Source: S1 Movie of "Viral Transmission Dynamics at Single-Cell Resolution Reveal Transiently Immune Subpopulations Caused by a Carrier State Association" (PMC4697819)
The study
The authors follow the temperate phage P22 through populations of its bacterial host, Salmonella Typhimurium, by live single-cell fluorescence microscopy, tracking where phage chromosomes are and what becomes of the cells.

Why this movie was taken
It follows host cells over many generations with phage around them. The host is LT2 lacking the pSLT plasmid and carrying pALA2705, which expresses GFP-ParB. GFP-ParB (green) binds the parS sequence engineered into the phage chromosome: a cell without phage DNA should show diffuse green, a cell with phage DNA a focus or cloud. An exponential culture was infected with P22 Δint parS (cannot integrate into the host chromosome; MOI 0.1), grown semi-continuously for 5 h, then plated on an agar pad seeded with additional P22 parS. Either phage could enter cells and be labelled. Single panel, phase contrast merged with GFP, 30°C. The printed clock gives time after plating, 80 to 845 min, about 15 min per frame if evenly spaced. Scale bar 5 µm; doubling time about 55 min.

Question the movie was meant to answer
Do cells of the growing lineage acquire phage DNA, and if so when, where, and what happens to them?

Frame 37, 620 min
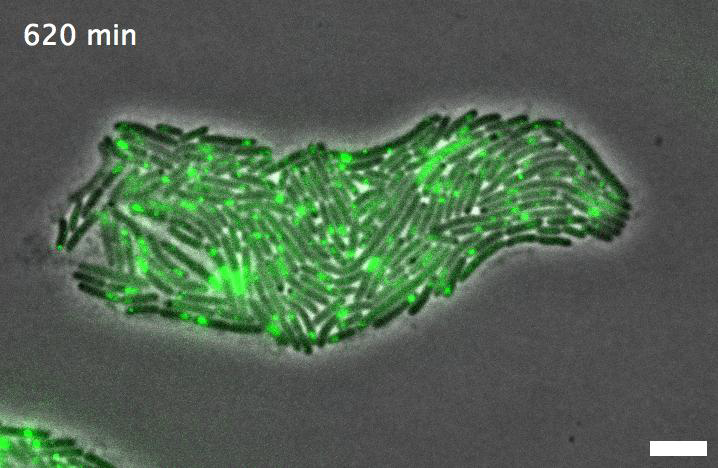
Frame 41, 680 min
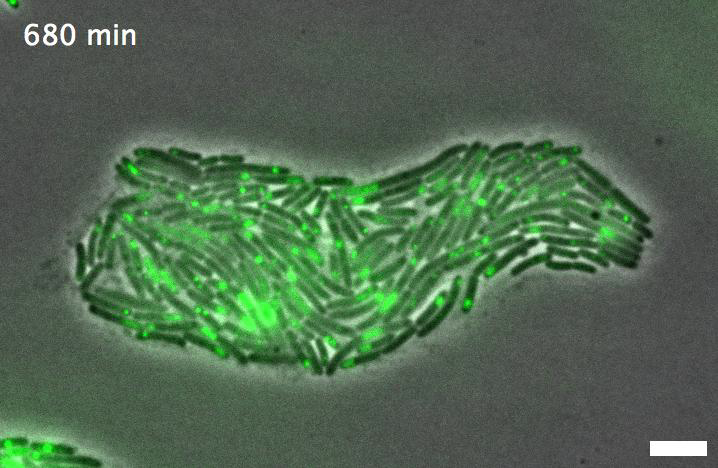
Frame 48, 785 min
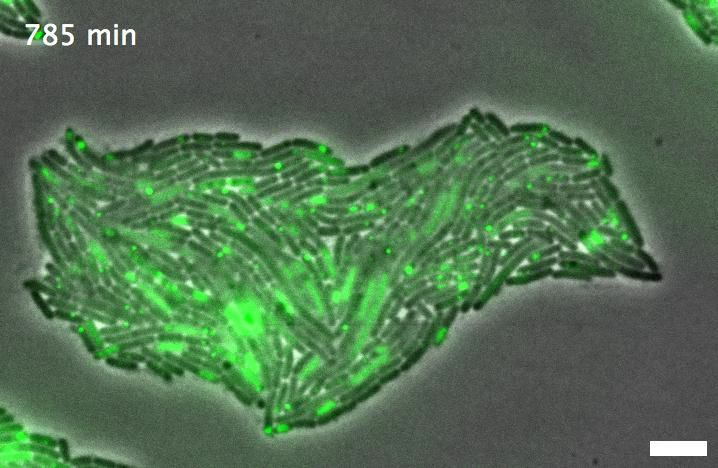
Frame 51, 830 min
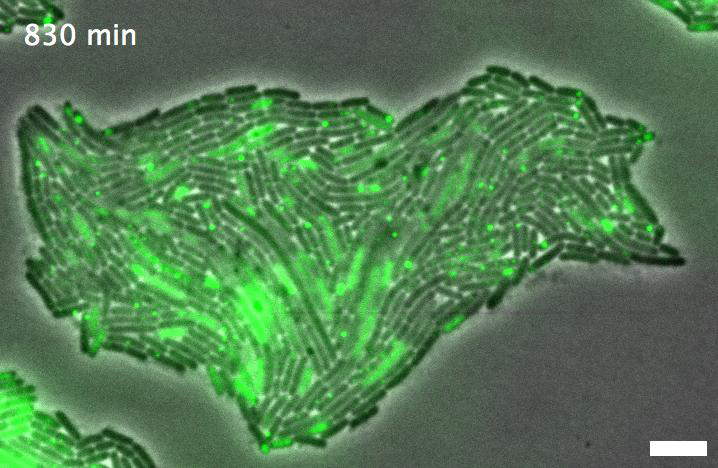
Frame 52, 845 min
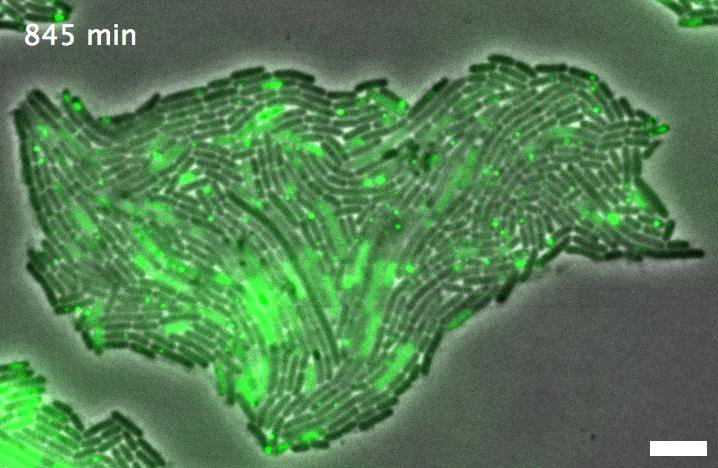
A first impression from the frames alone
Bright foci stay near one hundred while cells without visible phage DNA repopulate the colony. Seen: the notes record no increase in bright foci after 725 min although colony area rises about 1.7-fold. At the blunt-end corner one bright focus stays single while focus-free rods multiply beside it. Established: an integrated prophage is copied to every daughter, whereas a non-replicating chromosome passes to one. Inference: carriers may be shedding phage-free daughters that are temporarily protected by inherited proteins and now dominate growth. Balanced lysis and entry, never-infected survivors, or foci below detection are alternatives.

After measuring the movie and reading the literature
Regrowing colony gains few bright phage DNA spots
In one bacterial colony that regrew 1.74-fold after a phage attack, bright phage-DNA signals rose only from 76 to 94, which fits the authors' account of carriers shedding temporarily protected phage-free daughters, although this movie does not show that descent.

What could not be tested comes first. The movie does not show whether the focus-free rods descend from carriers, whether they resist phage, or whether they hold phage proteins. No carrier division was resolved well enough to score.

What is seen, in one colony: after the attack its area stays about flat from 530 to 710 min, then grows 1.74-fold between 725 and 845 min. Bright green peaks go from 76 to 94, so their density falls by about 29%. Artificial spots of similar strength are mostly recovered in every one of these frames, so the near-flat count is not a late loss of sensitivity.

Several measurements cut against a simple reading. At lower thresholds counts rise with area, but inverted peaks do too, so dim foci cannot be judged. Of 76 bright peaks, 24 were linked to the end: by eye 10 are compact foci, 9 are clouds or filled rods and 5 are ambiguous. Of the 10 compact foci, 3 had a bright neighbour within 15 pixels at the start and 6 at the end. Some partners are other foci drifting closer, but clean one-sided inheritance is not what the set shows. The right-corner focus and focus 15 do stay single; a left-edge focus becomes a pair, and small foci cluster at right-centre.

Focus-free rods stand at the right tip from about 500 min and in each later view, so survivors of the wave are a direct alternative source. One edge rod with at most a faint polar spot vanishes between 605 and 620 min, leaving a ghost: no visible focus does not prove no phage.

The paper supplies the missing biology by other experiments. Carriers of the non-integrating phage shed phage-free immune siblings (Fig 3B); SieA and GtrABC reporters dilute through them (Fig 4); losing both removes protection (Fig 5); an idle phage chromosome can stay single in a growing microcolony (Fig 6A). Of this movie the authors write that "new phage carrier cells and a new population of transiently resistant P22-free cells" form. One-sided inheritance of the carrier state was published earlier (PMC3573128).

I judge the observation partly confirmed. Carrier shedding as a material contributor to this regrowth has about even odds (0.5) on the evidence here, with wave survivors next (0.3). The reading itself is in the source paper; only a threshold-dependent count is left. Low interest.

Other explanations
1. Survivors of the wave as main founders: focus-free rods are at the right tip from about 500 min and at each later frame viewed, though individual lines were not linked. Not excluded; about 0.3.
2. Turnover (lysis against new entry): bright peaks relink to a bright peak about 0.5 per frame and to any peak about 0.7; late dark ghosts. Linking errors inflate this. About 0.1 as main cause.
3. Lysogens or replicating foci from the int+ pad phage: pairs and clusters against the symmetric lysogen foci of Fig 1C. They may be a minority; they speak against purely one-sided inheritance. About 0.05 as main cause.
4. Undetected phage DNA: dim injected spots are missed; colour is stored in coarse blocks, and an edge rod with at most a faint polar spot at 605 min is gone at 620 min leaving a faint ghost (1 event). Certainly inflates "focus-free"; about 0.05 as whole explanation.

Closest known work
PMC4697819 (opened, the source): nearest; same movie, same reading and mechanism. What is left as new is only the count of bright peaks against area in frames 44-52.
PMC3573128 (opened in passages): P22 carrier state, unintegrated DNA passed to one sibling, also without int; the passages read do not cover late colony regrowth.
PMC8835761 (opened in passages): repeats that the polar episome segregates asymmetrically; about pid transcription.
PMC8440029 (not opened, abstract opening only): review of alternative phage infection strategies.

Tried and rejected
Phase-based cell counting: rods fused. First mask picked a neighbouring colony at frame 52, redone. First zoom script failed, redone. Dim-peak counts rejected after the inverted-peak control. 24 of 76 links is a linking yield, not survival; by-eye check found 5 of the 24 ambiguous or mislinked. Thresholds tied to colony median or whole-image noise set aside because haze, gain steps and compression move both. An idea that focus 23 was the clean corner focus was wrong: it is the adjacent cluster.

